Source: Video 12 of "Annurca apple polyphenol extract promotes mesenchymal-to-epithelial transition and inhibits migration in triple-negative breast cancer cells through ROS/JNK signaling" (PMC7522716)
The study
The authors scratch confluent layers of cultured human breast cancer cells, film the cell-free gap, and test whether APE affects cell migration and whether reactive oxygen species and the kinase JNK are involved.

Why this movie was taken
It is one of a set of four MDA-MB-231 movies: untreated control, APE alone, APE after the ROS scavenger NAC, and APE after the JNK inhibitor SP600125. This is the last: cells pretreated for 1 h with 5 µM SP600125, then given APE at 200 µM catechin equivalents. The layer was scratched by hand with a pipette tip and washed to remove debris. Single panel, phase contrast, 5x objective, no fluorescent marker; grey levels show cell outlines only. The cell-free gap runs top to bottom between two cell sheets. One frame every 20 min; the printed clock runs from 00:00 to 28:00 (h:m). Scale bar 200 µm.

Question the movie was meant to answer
In cells given the JNK inhibitor before APE, what happens to the cell-free gap over time, and how do the cells at its edges behave?

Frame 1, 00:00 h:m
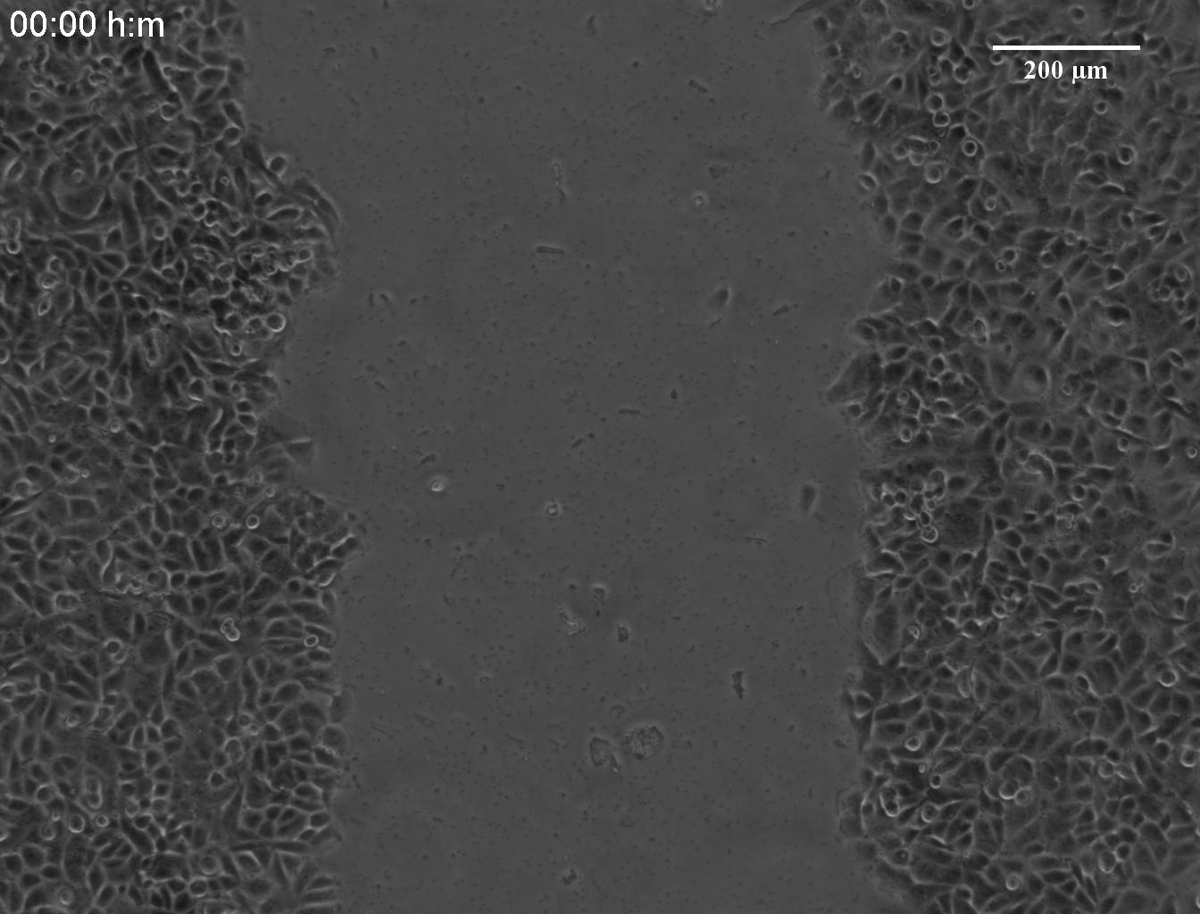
Two sheets of MDA-MB-231 cells face each other across a strip of bare substrate, and the tissue-level question is whether they can recolonise it. These triple-negative breast cancer cells are mesenchymal-like and, in other work, make little E-cadherin. They usually enter a wound as loosely attached individuals, pushing out actin-driven lamellipodia, gripping through integrin adhesions and retracting their rear, rather than as a tightly joined epithelial front. Losing neighbours on one side normally frees edge cells to polarise toward the space. JNK can support this by phosphorylating adhesion proteins such as paxillin, but it also carries oxidative stress signals toward arrest or death. Blocking it with SP600125 before APE therefore asks whether the extract acts on migration through JNK; the inhibitor could also slow cells by itself, and it hits other kinases.

At the start the sheets are confluent, with packed polygonal cells and some rounded, refractile ones that may be dividing, loosely attached or dying. The gap is about 700–800 µm wide and holds only scattered remnants. Its margins are jagged, as a hand-drawn scratch leaves them. A few edge cells already spread thin, flat margins onto the substrate, but most remain packed, so the layer has barely begun to respond.

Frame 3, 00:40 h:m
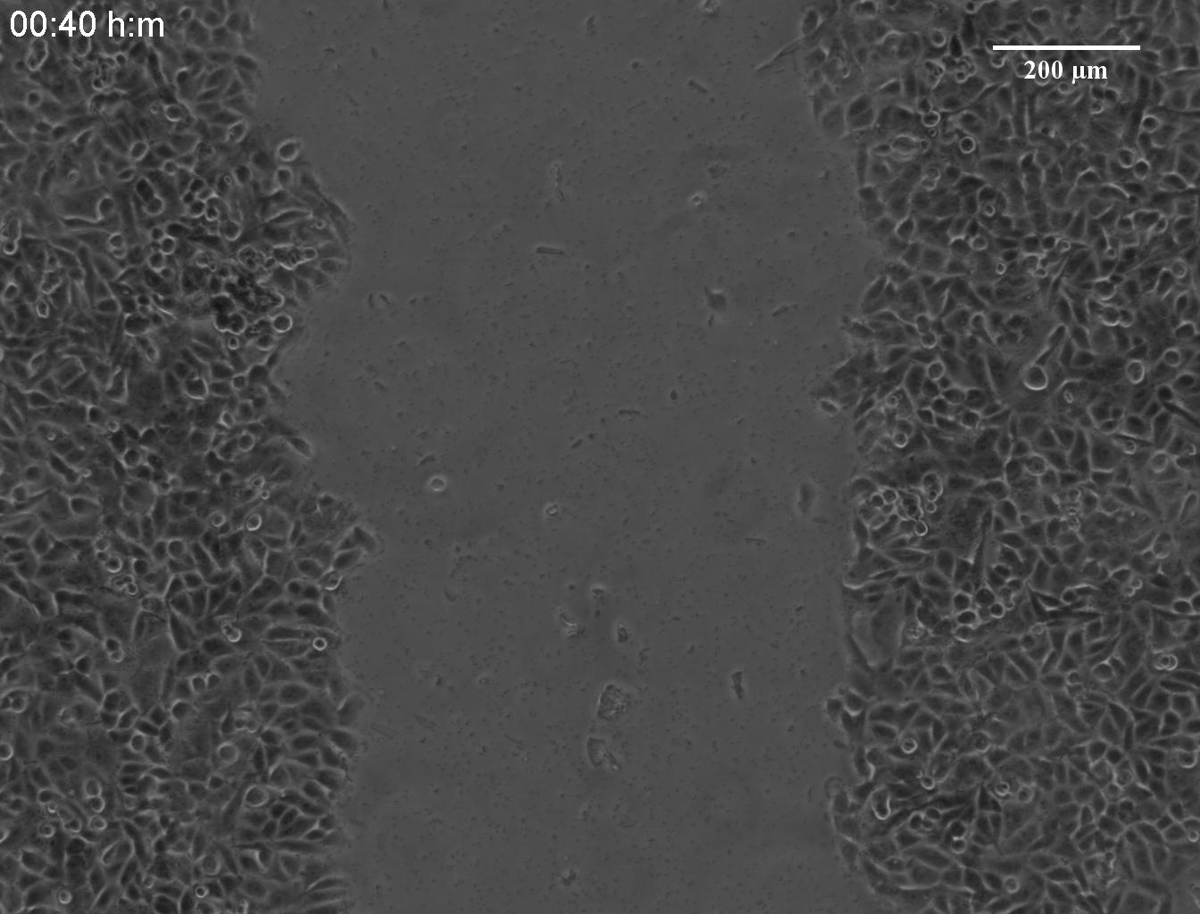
Both sheets have started to move into the space. The margins advance roughly 15–20 µm each in 40 minutes while debris stuck to the substrate stays put, so this is cell movement rather than stage drift. Edge cells lead with thin, flat protrusions, as on the pointed bulge of one sheet, which is consistent with actin-driven lamellipodia gripping fresh substrate. A cluster of rounded cells just behind the opposite margin shifts gapward by a similar amount, so nearby rows move too. A crowded layer released on one side probably relaxes and spreads outward as its front cells start to crawl; this frame pair cannot separate the two. No cell has broken away from either front.

Protrusion therefore still works with SP600125 and APE present, though such early movement cannot show whether JNK inhibition altered APE's effect. Deeper in one sheet, a large flat cell rounds up within 20 minutes, perhaps entering mitosis or losing adhesion.

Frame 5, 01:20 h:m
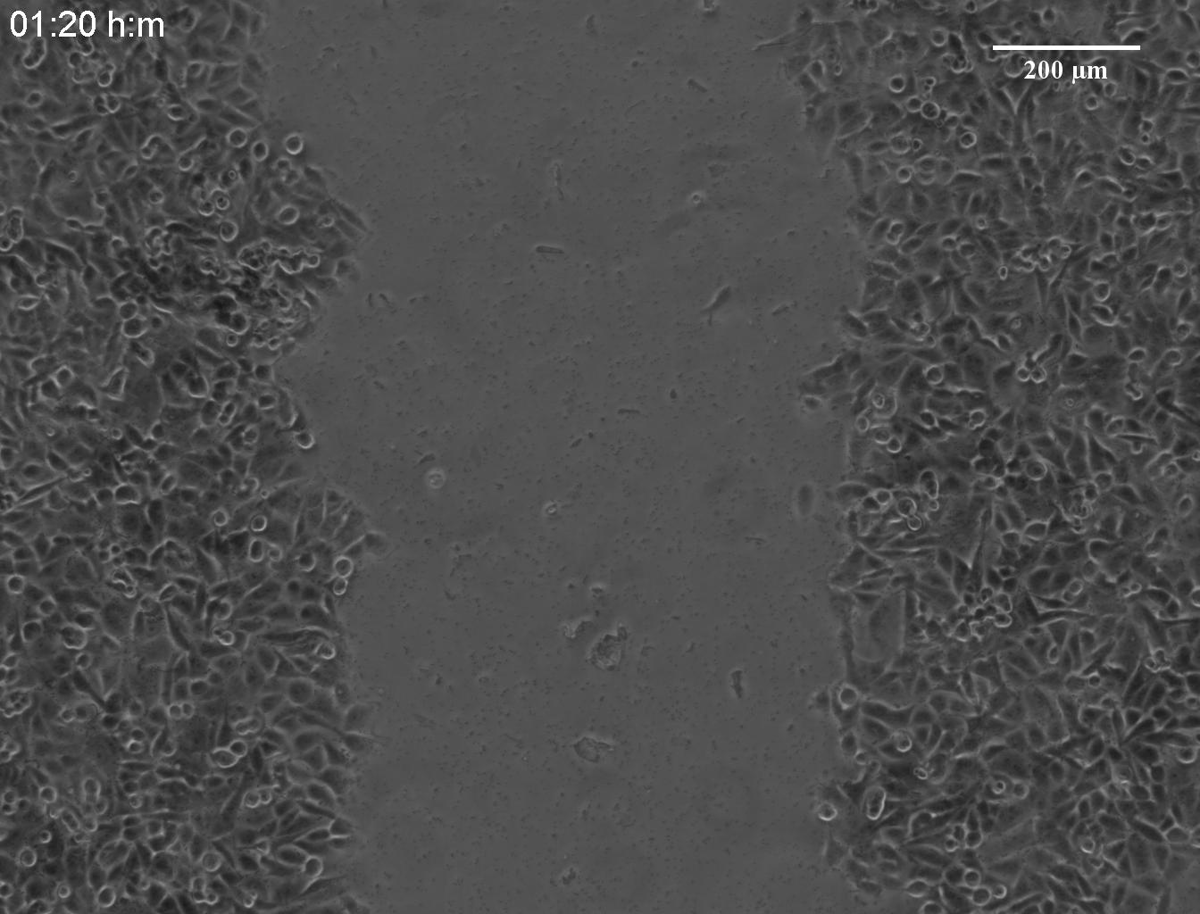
Both sheets keep advancing, still as attached fronts. Most edge cells gain roughly 10–25 µm in 40 minutes, with the furthest gains at existing bulges, where cells extend thin flat margins onto the substrate. This uneven advance suggests that local protrusion now matters alongside any relaxation of the crowded layer. Several edge cells do the opposite, rounding up and becoming refractile. They may be entering mitosis, when cells normally dismantle much of their adhesion, or they may be detaching or stressed by the treatment.

The large rounded cell deeper in one sheet is replaced by a tight group of two or three small round cells, which favours division over the loss of adhesion considered earlier. Cells can therefore probably still complete mitosis under SP600125 plus APE. In the gap, one compact remnant stretches into a spindle, probably a surviving cell that is re-adhering and polarising. None of this yet separates JNK's role from APE's.

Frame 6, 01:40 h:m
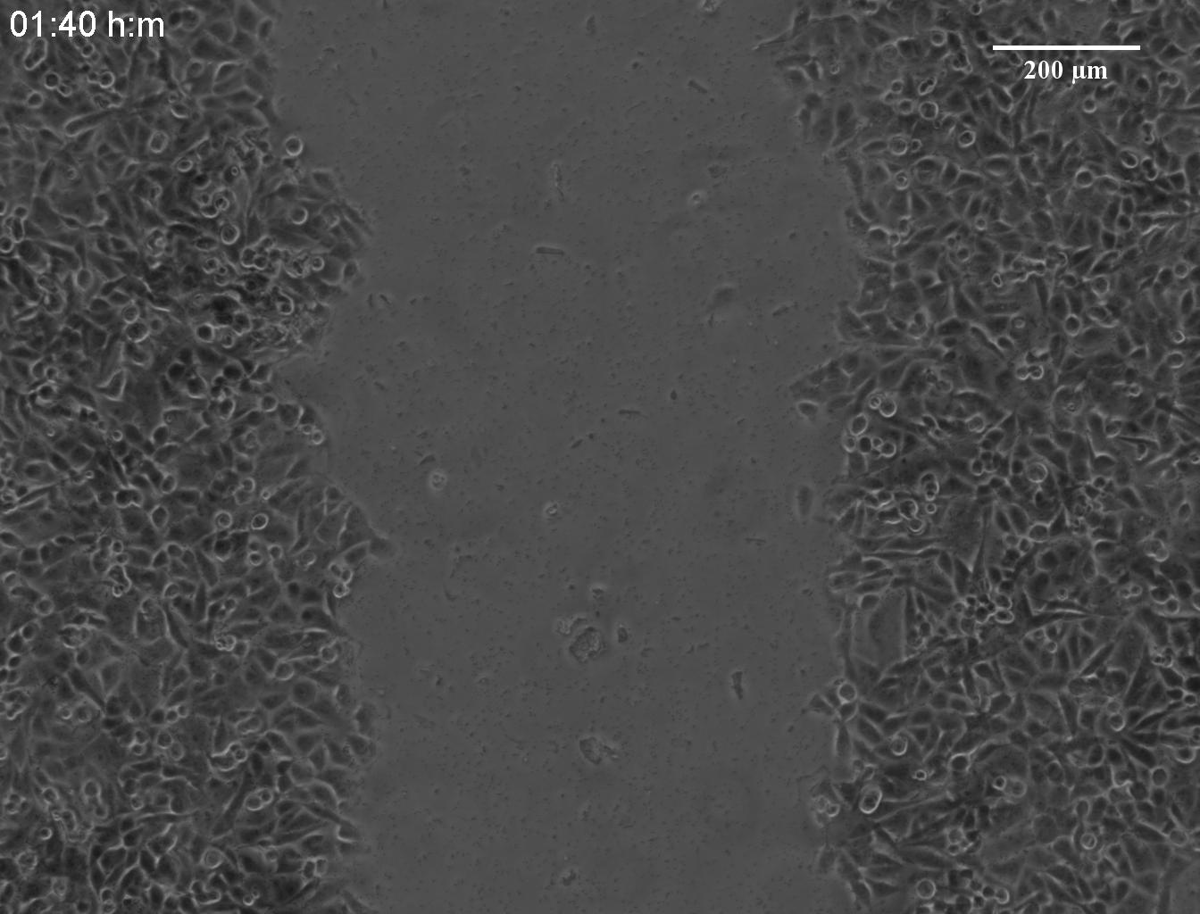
Both sheets keep creeping inward as attached fronts. The leading points gain roughly 10–15 µm in 20 minutes, and the pointed bulge pushes a thin, flat protrusion further onto the substrate. Shallower stretches move less, so the advance still depends on where edge cells get traction.

Some of the rounded edge cells now look mitotic rather than detached. One large refractile cell on the margin is replaced by two smaller round cells side by side, and a pair further along becomes a group of three. Division is the simplest reading, though blebbing or fragmentation could look similar at this magnification. Newly divided cells normally have to respread before they can crawl, so the front may lag briefly there.

The remnant that had stretched into a spindle in the gap is compact again, so the earlier suggestion of polarisation was premature; if alive, it has not kept a stable front and rear. The piled-up cells behind one margin are also loosening and rearranging.

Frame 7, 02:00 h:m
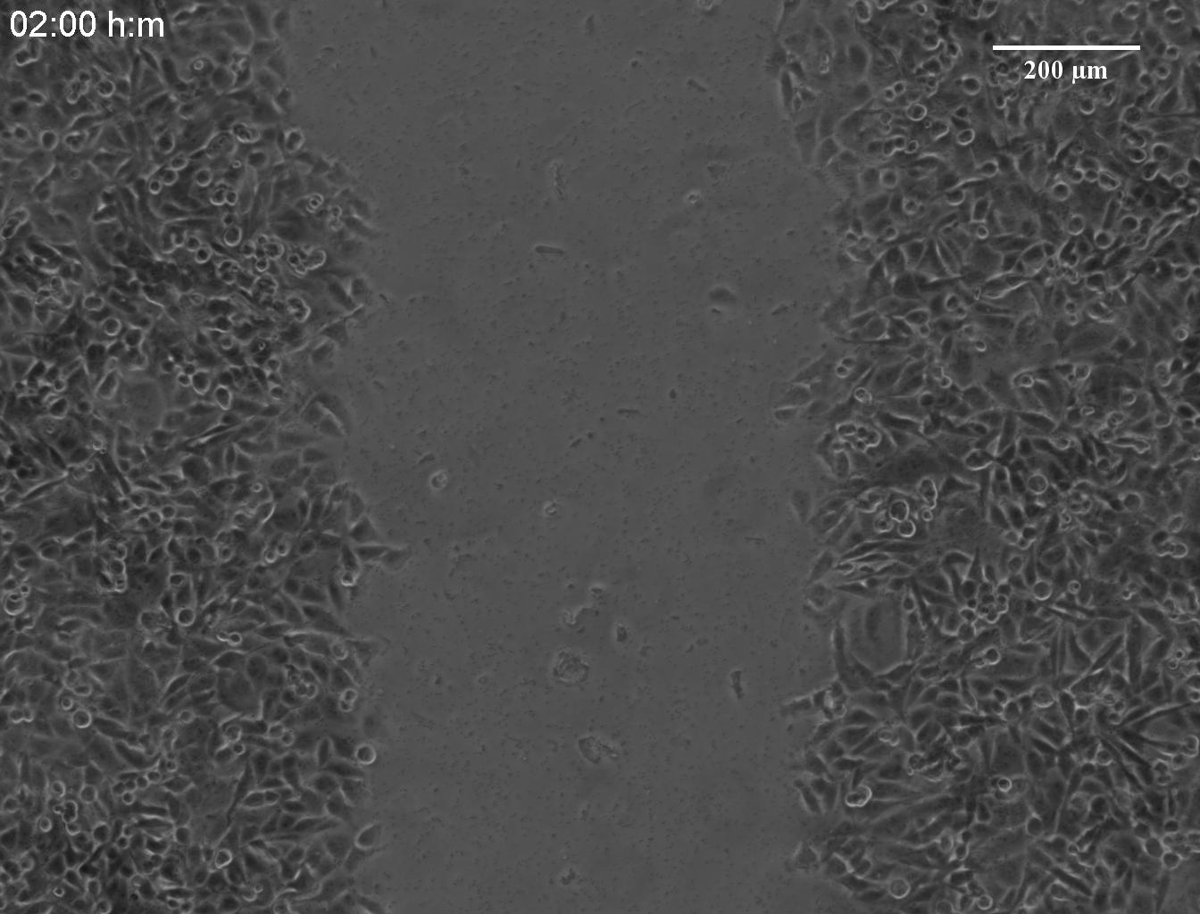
The edge cells now take on the migratory shape typical of this mesenchymal-like line, and both fronts are looser and farther in. Most stretches have gained roughly 15–35 µm since 01:40, against 5–15 µm in the previous 20 minutes, while most small debris stays put. The same abrupt rearrangement comes at this clock time in the APE-alone and NAC companion movies, so filming probably paused in several wells. The advance is real, but its speed cannot be read from this step.

The lagging hollow above the pointed bulge gains at least as much as its tip, so the advance no longer depends mainly on the existing bulges. Edge cells there, and along the lower part of the opposite sheet, are now more elongated or wedge-shaped and point into the gap, consistent with a polarised lamellipodium in front and a contracting rear. Beside the bulge tip, a rounded group gives way to a narrow cell with a bright end, probably respreading.

Cells behind the edge have also exchanged positions and lengthened, so crowding is easing deep in the layer. SP600125 plus APE permits this motility, but this movie alone cannot give JNK's contribution.

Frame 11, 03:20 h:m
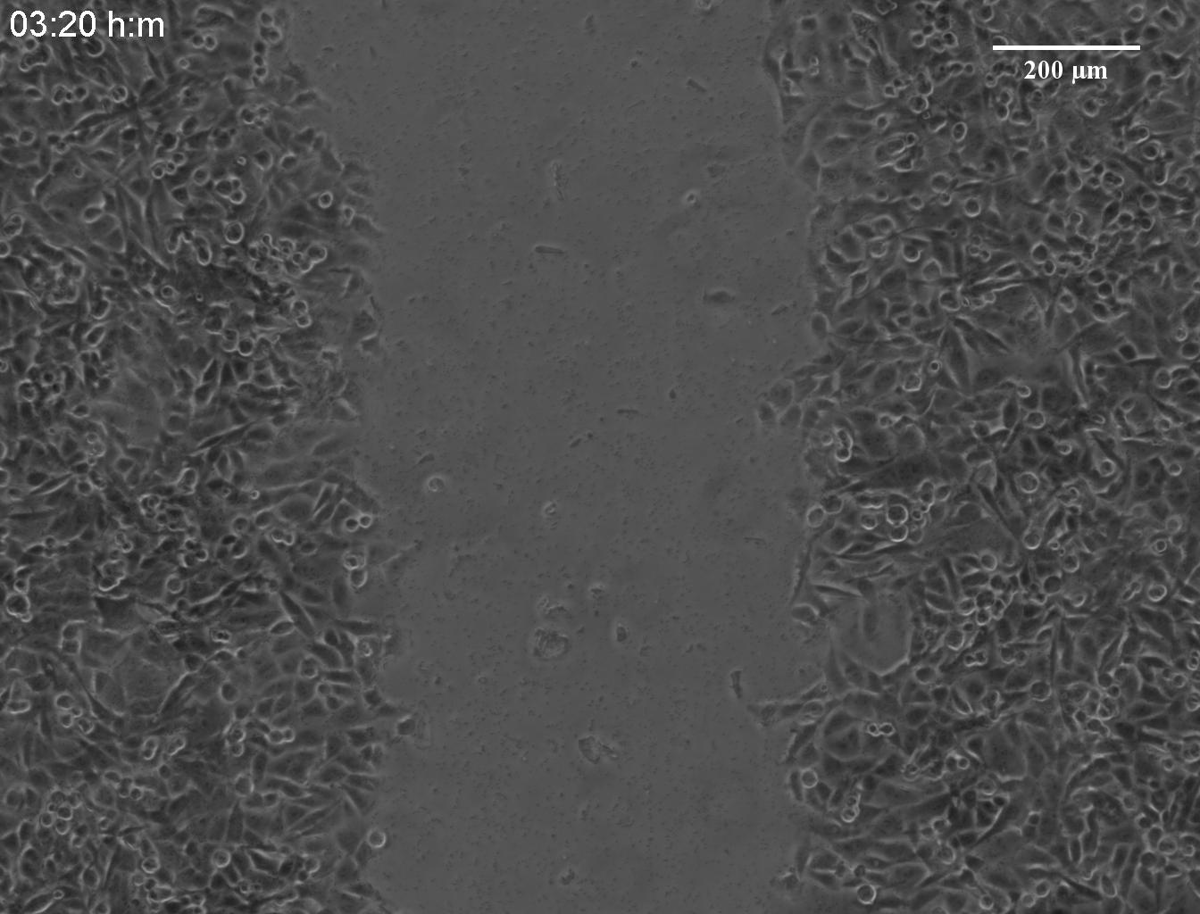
Both sheets are still invading, but slowly: most advancing points gain only about 10–35 µm in 80 minutes, spread across all the intervals. Edge cells probably alternate between protruding, gripping and reshaping, so the net gain per hour is small.

The furthest reach comes from a pointed group low on one front, which stretches well ahead of its neighbours yet stays connected to them. On the opposite sheet, the old bulge keeps its thin flat tip, but cells just behind it round up. One of these, already round by 02:20, is replaced by a side-by-side pair, which favours division and continued cycling under SP600125 plus APE.

Just behind the margin, above the pointed group, a smooth patch is probably one very large, flat cell with a dark oval nucleus. It was already there at 00:00, about 60 by 90 µm, and has spread to roughly 110 µm across as its neighbours moved gapward. A similar smooth, flat area has opened deep in the opposite sheet. Such large cells therefore did not arise during filming, although they could still reflect the hour with inhibitor. The gap remains wide, with no clear single-cell breakaway.

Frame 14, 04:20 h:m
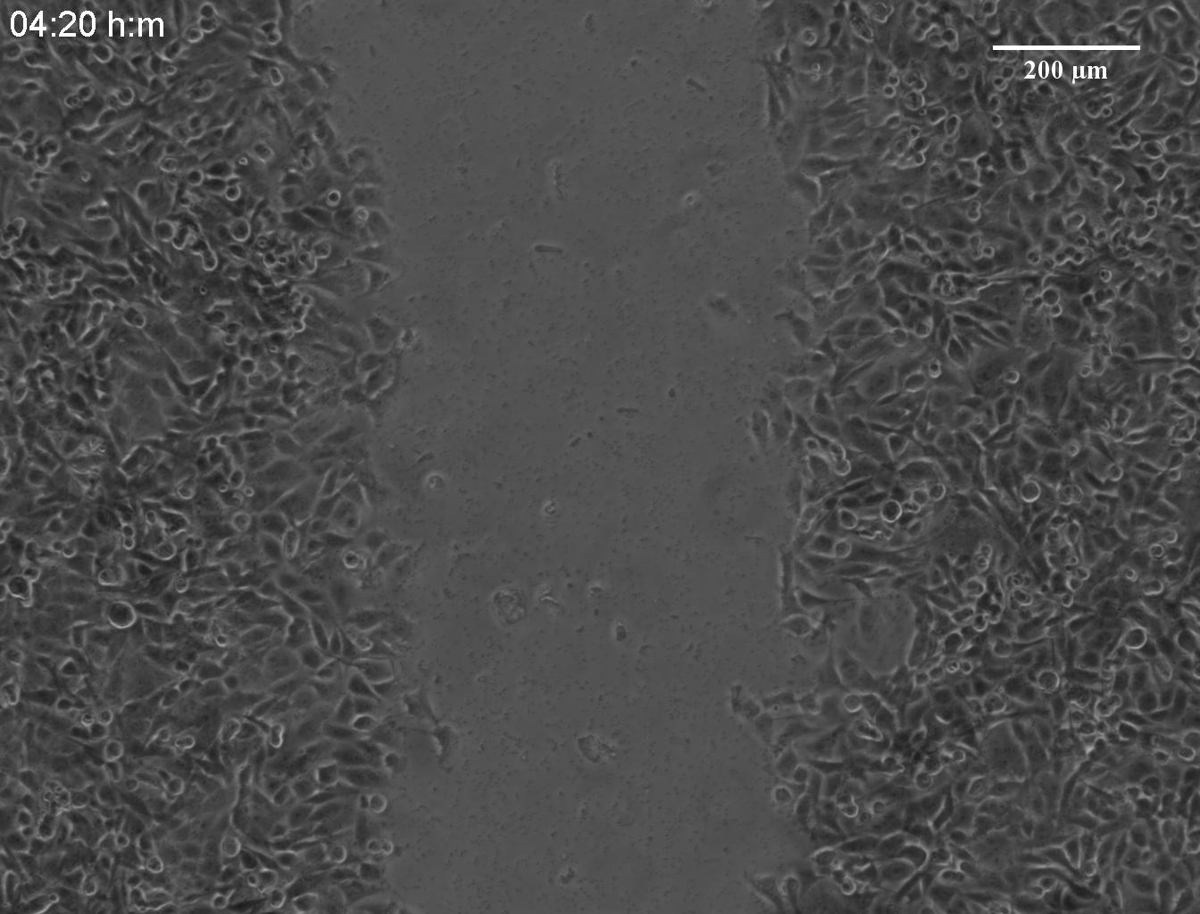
Both sheets keep closing the gap, now increasingly through a few strongly protruding cells rather than an even front. Most edges gain roughly 10–25 µm in the hour. Two neighbouring cells low on one sheet crawl about 50 µm, steadily and one behind the other, and look barely connected to the cells behind. This is the nearest thing yet to the loose, individual invasion expected of this line. Opposite, the pointed group's tip reaches a dark body just ahead of it, perhaps joining a surviving cell, so its apparent reach overstates crawling.

A small refractile pair in that sheet separates, then loses its bright halo by 04:20, consistent with daughters respreading after division. Other large cells stay round all hour. That could be slow mitosis or weak adhesion; SP600125 disturbs mitotic kinases in other work, but nothing here proves it.

A granular remnant shifts about 75 µm while the debris around it stays put; it may be drifting loosely rather than crawling.

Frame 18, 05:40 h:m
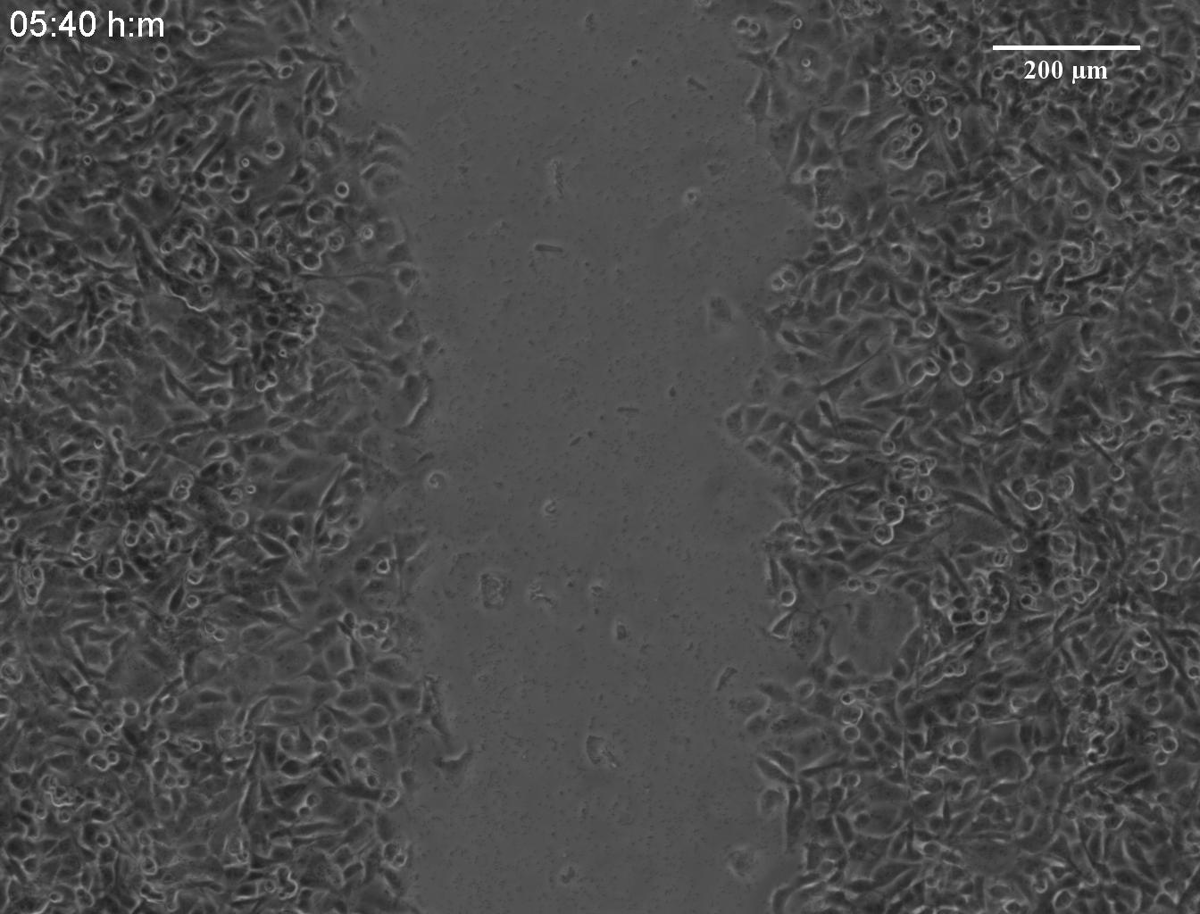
Both sheets keep closing the gap, which narrows by roughly 50 µm in 80 minutes as edge cells crawl across most of the two margins. On the sheet opposite the two leading cells, a wedge of cells at mid-height pushes forward about 40 µm while a notch above it barely moves, so traction remains local. The two leading cells gain only about 20 µm; one is now stretched and the tip cell spreads a curved, flat front, as in lamellipodial crawling.

The dark body that met the pointed group now stands apart as a slender cell, with bare substrate behind it, while the group's edge has drawn back. The contact was temporary, and this may be an early single-cell breakaway.

Beside the persistent smooth patch, a round cell is replaced by small neighbours, consistent with division. Deeper in, one large cell stays round throughout, which keeps delayed mitosis or poor adhesion possible. Migration clearly continues under SP600125 plus APE, but JNK's role still needs the companion movies.

